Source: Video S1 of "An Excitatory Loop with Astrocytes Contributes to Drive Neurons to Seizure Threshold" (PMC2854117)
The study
The authors combine calcium imaging and patch-clamp recording in brain slices and isolated brains to ask whether astrocytes, as well as neurons, take part in epileptiform discharges, which can be brief (interictal, under 3 s) or prolonged (ictal, tens of seconds).

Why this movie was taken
It is part of the basic description of a slice model. An entorhinal cortex slice from a young (postnatal day 14-18) Wistar rat is perfused with picrotoxin, a GABA-A receptor blocker, in Mg2+-free solution to induce epileptiform activity. Neurons and astrocytes are both loaded with the calcium dye Oregon Green BAPTA-1 AM, whose fluorescence rises with calcium. Confocal images, single panel, shown in pseudocolour (blue is low; green, yellow and red are presumably increasingly high). Orange arrowheads in the first frame mark astrocytes; in these slices neurons are the larger cells and astrocytes the smaller ones. Frames are 314 ms apart; the printed clock runs from 0 to 1 min 21 s. No scale bar is shown in the frames.

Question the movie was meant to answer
How does calcium change over time in neurons and in astrocytes during epileptiform activity, in which cells, and with what timing relative to each other?

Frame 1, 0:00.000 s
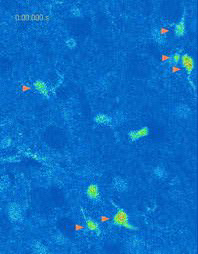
This entorhinal cortex slice holds two communicating cell networks. Neurons fire and excite one another through glutamate synapses, normally restrained by GABAergic interneurons. Astrocytes, which do not fire trains of action potentials, send fine processes among the synapses, clear glutamate and potassium, and sense transmitters. Here picrotoxin blocks GABA-A inhibition, and removing Mg2+ unblocks NMDA receptors, so recurrent excitation can recruit many neurons together.

Oregon Green BAPTA-1 reports both cell types, but calcium should rise differently in each. In neurons, spikes and NMDA receptors admit calcium within milliseconds, so a shared discharge should appear as a nearly simultaneous flash. In astrocytes, known Gq-coupled receptors release calcium from internal stores through IP3, typically over seconds. The movie can test whether astrocytes respond, and whether before or after neurons.

At this moment the neurons are probably between discharges: the larger, pale, rounded bodies, presumably neurons, barely exceed the surrounding neuropil, and no population-wide signal is present. The six marked astrocytes are brighter, several with visible processes, as are a few unmarked compact cells of uncertain identity. That brightness need not mean activation, because astrocytes often take up AM dyes avidly; only change from this baseline will show a calcium response.

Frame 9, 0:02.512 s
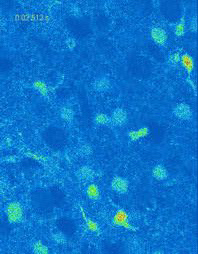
The neurons have just discharged together. For about two seconds they stayed at baseline; then, within a single 314 ms frame interval, the large round cell bodies across the field gained calcium, including several that had been almost indistinguishable from neuropil. Neurons far apart rise in the same frame, so recruitment is faster than this sampling can order. That fits recurrent glutamatergic excitation, freed from GABA-A inhibition, driving bursts of spikes, with calcium probably entering through voltage-gated channels and unblocked NMDA receptors. The surrounding neuropil brightens too, consistent with calcium entry into dendrites and axon terminals.

The marked astrocyte bodies show no clear change beyond flicker, so at this onset neurons lead. One exception is the thin process that reaches the slender lower astrocyte, which brightens in the same frame as the neurons. It may be a neuronal branch lying against that cell, or an astrocyte process with a faster response than its body. The unmarked compact bright cells stay flat, so they are not behaving like the recruited neurons, though this does not identify them. Whether this is a brief interictal burst or the start of an ictal discharge depends on how long the neuronal calcium stays raised.

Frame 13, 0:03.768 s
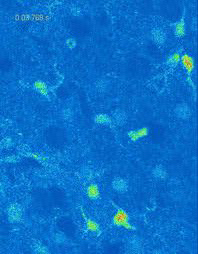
The neurons' discharge was brief, and their calcium is already being cleared. The large round cell bodies peaked at the onset and have faded together in every frame since, keeping about a fifth of their rise after 1.3 s. Because dye signals usually outlast the spikes, firing probably stopped early while pumps and exchangers removed the calcium. This duration fits an interictal burst rather than an ictal discharge.

As neurons recover, one astrocyte clearly responds. Lacy branches emerge from the small cell beside the brightest cell in the upper field, first about 0.6 s after the neuronal rise and then more strongly, while its body begins to brighten about 1 s after the burst. Fading neuropil improves contrast, but these branches gain signal themselves. Glutamate released by the burst probably triggers IP3-dependent release there; in other work, intense neuronal activity evokes calcium rises that travel along astrocyte processes to the soma (reviewed in PMC6482266). The curved process of the astrocyte on the opposite side may also be gaining calcium, but so far barely beyond flicker. Other small, bright cell bodies and the isolated lower process stay flat.

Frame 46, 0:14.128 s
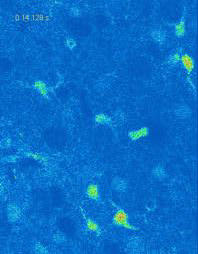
The neuronal network stays quiet for about ten seconds after its burst. The large round cell bodies remain near baseline, with no second population-wide rise, supporting the earlier reading of a brief interictal event. Recurrent excitation is still disinhibited, so this pause is probably refractory: after-hyperpolarising potassium currents and depleted glutamate release are plausible causes.

The astrocyte beside the brightest cell completes a slower, self-limited response. Its branches are strongest at about 4.1-5 s and its body peaks at about 5.3 s; by 7 s the branches are back to rest and the body is fading, reaching rest by about 9-10 s. Calcium thus appeared in the branches before the body finished responding, fitting release that starts near synapses and ends as SERCA pumps refill the stores. The opposite astrocyte's curved process brightens briefly at about 4-5.7 s.

The uppermost astrocyte also responds weakly: its body rises slightly at about 4.4-5.7 s, two to three seconds after the burst, then returns. Other bright small cells remain steady or change barely, so one burst engaged only a few astrocytes detectably, and to very different degrees.

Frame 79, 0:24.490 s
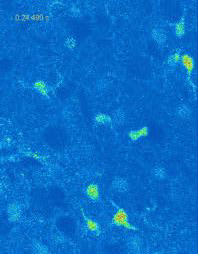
Both networks stay at rest through these ten seconds. The large round neurons remain close to neuropil level with no shared rise evident, so disinhibition alone is not producing continuous synchronous firing. About 22 s after the burst, the slice may still be recovering from it, or it may be excitable again but lack enough coincident firing to ignite recurrent excitation. Calcium imaging at this speed cannot separate these, because sparse single spikes could go undetected.

The astrocytes are equally quiet. The cell beside the brightest one, which responded after the burst, shows no second rise in its branches or body. This modestly favours a burst-triggered response over ongoing spontaneous oscillation, though one event cannot settle it. The bright bodies and processes elsewhere hold steady within flicker, as expected if their brightness mainly reflects dye loading and resting calcium.

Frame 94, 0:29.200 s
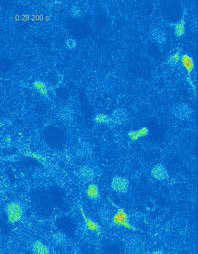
The neuronal network ignites again, about 26.7 seconds after its first burst. The large round neurons sit at baseline until at least 28.9 s, then gain calcium within a single 314 ms frame. The neuropil brightens with them, which fits calcium entering dendrites and terminals as well as cell bodies. The network had therefore regained enough excitability for a few coincident spikes, probably, to restart recurrent glutamatergic excitation.

The lower-field neurons have risen strongly, those in the middle partly, and the pale neuron near the upper astrocyte not yet. This gradient does not establish spread through the tissue: it runs along the scanning direction and is alike on both sides of the field, as expected if a near-simultaneous burst began while the confocal beam was part-way through the frame.

The marked astrocyte bodies show no clear rise before or during this onset, so neurons again lead visibly. The thin process at the slender astrocyte once more brightens with the neurons, as it did at the first burst, which suggests that it follows neuronal firing closely. Whether this becomes ictal depends on how long neuronal calcium stays raised.

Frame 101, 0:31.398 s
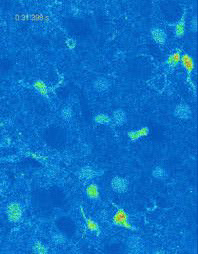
The neurons discharge twice in quick succession. After the first burst the upper neurons join by 29.5 s, consistent with the scan catching up, and all fade by 30.5 s, then rise together again at 30.8 s before fading once more. Recurrent excitation has thus re-ignited within about 1.6 s, far sooner than after the first burst of the movie, probably because residual depolarisation or lingering NMDA-receptor current outlasted any refractoriness. This could be a short interictal cluster or the beginning of an ictal discharge.

The astrocyte beside the brightest cell follows again. Apart from a hint in its branches at 30.1 s, branches and body both rise clearly at 30.8 s and keep climbing. That is about 1.6 s after the first burst but in the same frame as the second. A delayed reply to the first burst is likely, since this body's rise after the movie's opening burst was similarly late, but the movie cannot order it against the second burst. The opposite astrocyte's curved process and the isolated lower process also gain signal at about 31.1-31.4 s. Repeated responses in the first of these cells strengthen the case for neuronal triggering, probably through glutamate and IP3-dependent release, while most marked astrocyte bodies stay near rest.

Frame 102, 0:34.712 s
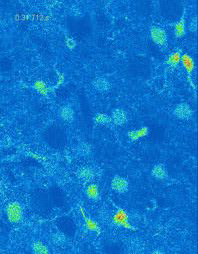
The neurons discharge a third time in the cluster. The printed clock reads 31.712 s, so in a single 314 ms frame interval the large round cell bodies rise together from their partial decay. The neuropil brightens with them, as expected if dendrites and terminals also gain calcium. This rise comes about 0.9 s after the second, and neurons had not fully returned to rest. Repeated re-ignition suggests that lingering depolarisation is repeatedly re-engaging recurrent excitation, perhaps through NMDA-receptor current and accumulating extracellular potassium. The episode is now approaching 3 s, so an ictal discharge looks more likely but is not established.

The astrocytes are starting to join, at their own pace. The cell beside the brightest one keeps both its body and its branches raised; the branches look fainter only because the neuropil around them is brighter. The uppermost astrocyte's body shows its first rise of the episode, about a quarter of what would be a strong response, and the opposite astrocyte's curved process brightens further while its body edges up. These first rises come about 2.5 s after the episode began, so they fit an accumulating neuronal drive better than an instant reply to this burst.

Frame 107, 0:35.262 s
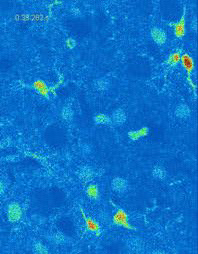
Repeated neuronal bursts now recruit more astrocytes, including cells that seemed unresponsive. By the printed clock (33.282 s), four further process-bearing cells have raised body calcium. The opposite and uppermost astrocytes climb steeply through 32.0-32.3 s, while neurons are fading from their third burst; the slender lower cell begins at about 32.3 s and the brightest upper cell climbs mainly at 32.65-32.97 s. These staggered, sustained rises reach half their size about 3-4 s after the episode's onset, fitting glutamate-driven IP3 accumulating until each cell crosses its own release threshold. A branched process near the upper edge and a small ring-shaped profile, perhaps astrocyte membrane around a capillary, brighten as well. The larger lower cell is only starting to rise, and the central paired bodies and the compact round cell remain steady.

The neurons fade until 32.34 s, discharge together a fourth time at 32.65 s about as strongly as before, then fade again. With bursts spanning more than 3 s, the episode exceeds the interictal limit and looks increasingly ictal. Several astrocytes rise before this fourth burst, so they could feed glutamate back to neurons, but three bursts had already occurred without them and the sequence alone does not show feedback.

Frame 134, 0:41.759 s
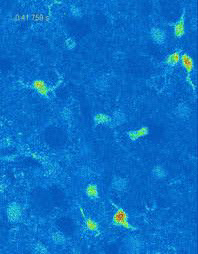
The neurons have sustained an ictal-type discharge, and its continuous phase is ending. From 33.3 s to about 41 s on the printed clock they fire burst after burst, roughly 0.6-1.3 s apart (33.9, 35.2, 36.1, 36.7, about 37.6, 38.3, 38.9, 39.9 and 40.8 s). Each burst renews cell-body calcium before the last is cleared, so the cells never reach rest; faster bursts would be missed at this sampling. After a weaker burst at 40.8 s the neurons fade, and by 41.8 s most are near rest. Some 11-12 s of raised neuronal calcium settles the earlier doubt: this is not interictal. In related slice models, a sustained tonic phase gives way to separate afterdischarges (PMC4751973), so quiet at this moment need not be the end. Potassium currents and transmitter depletion could be slowing re-ignition.

Astrocytes follow their own time courses. The slender lower cell declines from about 36 s and is half-way down by 39 s while neurons are still bursting, whereas its larger neighbour peaks at about 37 s and is still somewhat raised at 41.8 s. The brightest upper cell peaks at about 34.5 s and falls slowly; the opposite cell holds a plateau. Such staggered peaks fit separate IP3-dependent release and store refilling in each cell. Because some astrocytes decline mid-discharge, continued bursting does not require all of them to stay raised.

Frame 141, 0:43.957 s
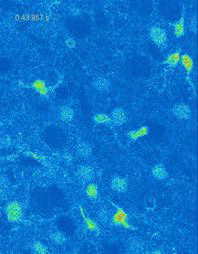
The neurons have not stopped, but their firing has broken into separate bursts. Calcium rises in the large round cell bodies from 42.07 s, lower-field neurons first and upper ones one frame later (again as expected from line-by-line scanning). It decays until 43.64 s, then jumps across the whole field at 43.96 s. Synchronous bursts about 1.6-1.9 s apart, with near-recovery between them, resemble the clonic afterdischarges that follow the tonic phase in related entorhinal slice models (PMC4751973). Each burst probably activates potassium currents and depletes transmitter, and recurrent excitation re-ignites once these partly recover.

The astrocytes keep declining through both bursts. The slender and larger lower cells, the brightest upper cell and the uppermost one are all back near their starting brightness by about 43-44 s. The branched process at the upper edge and the tail of the brightest cell dim too. The opposite cell and the one beside the brightest stay raised but are falling slowly. Stores or receptors may be temporarily refractory, or glutamate release too brief to renew IP3. No astrocyte visibly rises before either burst, so a fresh astrocytic calcium rise seems unnecessary to trigger each one.

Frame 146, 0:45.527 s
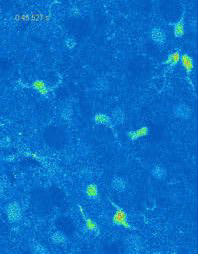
The neurons are clearing calcium from the last burst, and no new one follows within about 1.6 s. Their large round cell bodies fade together in each frame until most are near rest by 45.2-45.5 s. One pale cell at the lower edge of the field still keeps about two-thirds of its signal, perhaps because it fired more, buffers more calcium or lies partly out of focus. The neuropil dims too. The previous bursts were about as far apart as this pause has lasted, so the ictal episode may be ending or simply between afterdischarges.

The astrocytes are returning toward rest as well. The larger lower, brightest upper and slender cells have fallen slightly below the brightness they had at the start, so their responses are over; a small part of that loss may be focus or dye, because the compact, unresponsive round cell dims similarly. The opposite astrocyte's body falls steeply here and its curved process is near rest. Only the cell beside the brightest one stays clearly raised: its body and lacy branches hold steady through the burst, and the branches merely look clearer as the neuropil dims. This burst therefore evokes no new astrocyte response that the movie can show.

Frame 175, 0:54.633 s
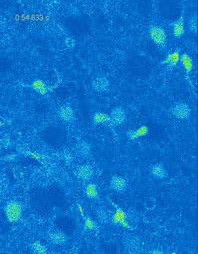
The neurons keep discharging, so the pause at 45.5 s did not end the episode. Strong shared bursts occur at 46.2, 49.6, 51.8 and 54.6 s, each a one-frame rise followed by decay nearly to rest. The intervals, 2.2, 3.4, 2.2 and 2.8 s, are irregular but mostly longer than the 1.6-1.9 s between the two bursts before them. That would fit discharges spacing out as potassium currents and transmitter depletion take longer to wear off. In other disinhibited low-Mg2+ slices, slow after-hyperpolarisation following a discharge can outlast several seconds in some neurons (PMC13565759).

The astrocyte beside the brightest cell responds in step with some of these bursts, but late. Its body peaks at 47.7 s, about 1.5 s after the 46.2 s burst. It then falls almost to rest by 50.9 s, rises a little at 51.5 s together with its branches, and climbs to a second strong peak at 53.1-54 s, again about 1.5 s after a burst. These delays match its replies earlier in the movie, although with bursts this frequent some coincidence is possible. The isolated lower process brightens transiently near 46-48 s. The larger lower and brightest upper cells fade further below their starting level, with no jump to match the neurons; the compact unresponsive cell fades too, so focus or dye loss probably contributes.

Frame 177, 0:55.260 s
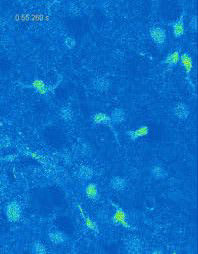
The neurons are already clearing calcium from this burst. Their large round cell bodies fade together in both frames after 54.6 s, most to 40% or less of the rise within 0.6 s, and the neuropil dims with them. The pale cell at the lower edge clears more slowly, keeping about three-quarters of its rise, as it did after an earlier burst. The decay resembles that after earlier bursts, so firing probably stopped early while pumps and exchangers remove calcium, and this looks like another discrete afterdischarge.

Several fine processes follow the neurons rather than lagging behind them. The thin process at the slender lower cell and threads at the left edge are brightest in the burst frame itself, which points to neuronal branches or very fast local signals, not to delayed IP3-dependent release. A short thread near the upper astrocytes is still brightening at 55.3 s, so a slower local response is possible there, though weak. Astrocyte bodies do not rise. The one beside the brightest cell loses calcium steadily, which shows that its previous response is ending rather than being renewed by this burst.

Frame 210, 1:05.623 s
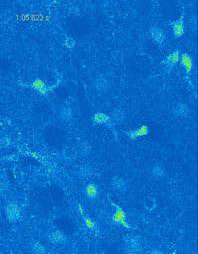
The neurons are still producing afterdischarges, now further apart. After the 54.6 s burst decays they stay near rest until 59.7 s, when calcium jumps across the field in one frame; they clear again by about 61 s and repeat at 63.1 s, reaching rest by about 65 s. Intervals of 5.0 and 3.5 s are longer than most of those before, which supports a slowing rhythm. The bursts themselves have not faded away: the upper neuron still gains about nine-tenths of what it gained at the movie's first burst, whereas some lower-field neurons gain only a third to a half. Fewer spikes in those cells could explain this, but a slight focus change there could too. Potassium currents and transmitter depletion probably lengthen the recovery between bursts.

Astrocyte responses are now mostly local. The body beside the brightest cell sinks to rest by about 58-59 s and is not re-engaged by either burst, unlike at 46.2 and 51.8 s. The isolated lower process brightens from about 57 s to a peak near 58.5 s, about 4 s after one burst and before the next, so it has no tight link to either. Other astrocyte bodies remain steady or decline slightly, with no body-wide response. Single bursts several seconds apart may release too little glutamate to recruit whole cells, or the stores may not yet have recovered.

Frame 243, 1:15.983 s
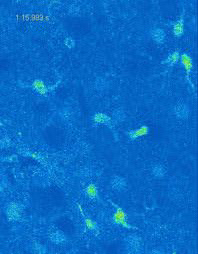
The neurons fire one more synchronous burst in this interval and are otherwise quiet. The large round cell bodies rest until 69.1 s, gain calcium at 69.4-69.7 s (lower-field rows one frame before the rest, as line scanning would produce), and clear by about 71 s, after which no burst follows up to 76 s. The burst comes about 6.5 s after the previous one, the longest gap yet in this episode, while its size is much like the last. Lengthening gaps with well-preserved bursts fit recovery from potassium currents and transmitter depletion becoming the limiting step, rather than recurrent excitation itself failing. By a criterion used in related slices, discharges less than 10 s apart still belong to the same ictal event (PMC4751973), so the episode has not clearly ended.

The astrocytes do not respond as whole cells. Their bodies are at or below the level they had at the start, so body-wide calcium signals ended long before the neuronal bursting. The isolated lower process brightens once more at about 65-69 s, peaking near 67.7 s, and fades by about 71 s without its neighbours joining. Its rise precedes the 69.4 s burst and follows the 63.1 s one by several seconds, so this may be spontaneous local release.

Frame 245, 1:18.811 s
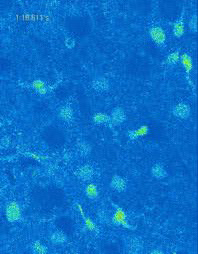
The neurons fire together again. The printed clock appears to read 1:16.611, making the rise a single-frame event: the large round cell bodies are still near rest at 1:16.297, then gain calcium across the whole field within 314 ms. The upper and lower-field neurons rise visibly, and middle-field cells barely distinguishable from neuropil reappear.

This burst comes 6.9 s after the last one and is of similar overall size, the upper neuron rising as much as at the start of the movie. Recurrent excitation can therefore still recruit the network fully once potassium currents have subsided and transmitter stores have refilled. Spaced like the preceding bursts, it is most simply a late afterdischarge of the same episode.

Astrocyte bodies show no matching rise just before or during this onset, so neurons again lead visibly. The thin process at the slender lower cell brightens with the neurons, as at earlier bursts.

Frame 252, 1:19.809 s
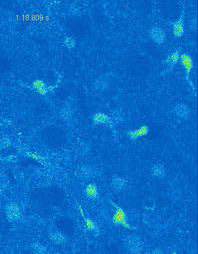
The neurons' burst was brief, and their calcium has been cleared. By the printed clock (1:16.611 to 1:18.809), the large round cell bodies fade together, fastest in the first 0.6-1 s, with no rebound, and are back near rest after about 2 s. The middle-field cells sink almost into the neuropil; the large neuron at the lower left looks brighter only because its resting signal is higher. Firing therefore probably stopped early, as pumps and exchangers took over. No sustained ictal firing has restarted, but brevity alone cannot tell a late afterdischarge from an interictal event, because single afterdischarges were equally brief.

The astrocytes show no detectable response. The isolated lower process stays at the dim level it had before the burst, the branches beside the brightest cell do not reappear, and astrocyte bodies hold steady. A single synchronous burst is thus not enough now to evoke a visible astrocyte signal, even in the cell that answered the first burst of the movie; depleted stores, desensitised receptors or less glutamate release could explain this.

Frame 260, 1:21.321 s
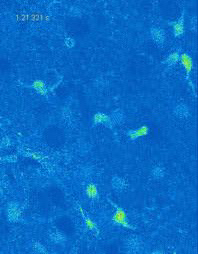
The neurons end the movie at rest: no burst follows in the 4.7 s after the last one (printed clock 1:16.611 to 1:21.321). Their large round cell bodies stay close to their resting level. The last discharge was therefore single and brief, but earlier pauses between afterdischarges were longer than this, so the episode may not have ended.

The astrocytes are quiet too. The isolated lower process and the branches beside the brightest cell stay at rest, and no marked body shows a transient. The larger lower and brightest upper cells have brightened slightly over the last ten or so seconds, but the compact unresponsive cell has done the same, so focus is a likelier cause than calcium.

Across this movie, neurons rise together within a frame or two, while astrocytes respond later, over seconds. One astrocyte answers even a single burst, but cell bodies are widely recruited only during the prolonged discharge, and they return to rest while separate neuronal bursts continue. This timing supports neuron-to-astrocyte signalling; whether astrocytes help sustain ictal firing needs direct manipulation.

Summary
With GABA-A inhibition blocked and NMDA receptors freed from Mg2+, recurrent excitation can probably recruit neurons almost together; astrocytes respond more slowly, probably through glutamate-driven IP3 release. Neurons discharged at 2.5 s, lost about 80% of that rise within 1.3 s and then stayed quiet for nearly 27 s. One marked astrocyte responded clearly, its branches about 0.6 s after the burst and its body peaking near 5 s; the uppermost one rose slightly, and other bodies changed little. Neurons re-ignited at 29.2 s and fired repeated bursts 0.6-1.6 s apart until about 41 s without returning to rest. Astrocyte bodies joined at staggered times, half-rising at about 31-33 s in five marked cells and 35 s in the sixth. Four were back near rest by about 43-47 s. Neurons then fired separate afterdischarges at 42.1, 44.0, 46.2, 49.6, 51.8, 54.6, 59.7, 63.1, 69.4 and 76.6 s: gaps lengthened from under 2 s to nearly 7 s while the bursts stayed strong in several cells. During these, only one astrocyte body clearly responded again. Potassium currents and transmitter depletion may set the gaps, but the movie does not test this.

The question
Largely, for timing. Large neurons rise together within one or two 314 ms frames and decay in about 1-2 s unless bursts repeat; apparent top-to-bottom differences at onset follow the line scan. No astrocyte body clearly leads the 2.5, 29.2 or 76.6 s onsets. Astrocyte branches follow the first burst by about 0.6 s and that cell's body by 1-1.6 s. Most other bodies begin 2.5-3 s or more into the ictal episode, after at least three bursts. A single burst engaged few astrocytes; the prolonged discharge engaged all six marked cells. Astrocyte bodies had mostly recovered while afterdischarges continued, so raised calcium in these bodies is not needed for each burst. The movie contains one ictal episode and one isolated interictal burst, lacks electrical recording, and could miss fine-process signals. A slight late focus or dye change limits slow trends after about 45 s. It shows timing, not whether astrocytes sustain the discharge.

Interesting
1. The astrocyte beside the brightest cell answered the single early burst. During the afterdischarges its body rose again with peaks about 1.5 s after the 46.2 and 51.8 s bursts, but it ignored those from 54.6 s on. It may have a low threshold or sit near highly active synapses, with stores or receptors that tire. Fairly sure of the rises, less of the pairing with single bursts. Test: faster imaging with membrane-targeted GCaMP, with mGluR5 or purinergic blockers.

2. The isolated lower process brightened alone at about 47, 58.5 and 67.7 s, roughly every ten seconds, without a fixed delay after bursts. It could be an endfoot around a capillary, or a process wrapping a cell, with partly independent release. Low confidence in its identity, moderate in its independence. Test: label vessels and aquaporin-4; repeat with tetrodotoxin.

3. The thin process at the slender lower astrocyte brightened in the same frame as the neurons at several bursts, while that cell's body rose only during the ictal episode. It may be a neuronal branch crossing the cell rather than astrocytic. Sure of the timing, unsure of the identity. Test: SR101 counterstaining, or filling the astrocyte with dye through a patch pipette.

4. The central paired bodies and the compact round cell beneath stayed nearly flat during the ictal episode. They could be unresponsive astrocytes, other glia or unhealthy cells. Fairly sure of the flatness, unsure of identity. Test: SR101 loading, post hoc NG2, Iba1 and S100β staining, and local agonist puffs.

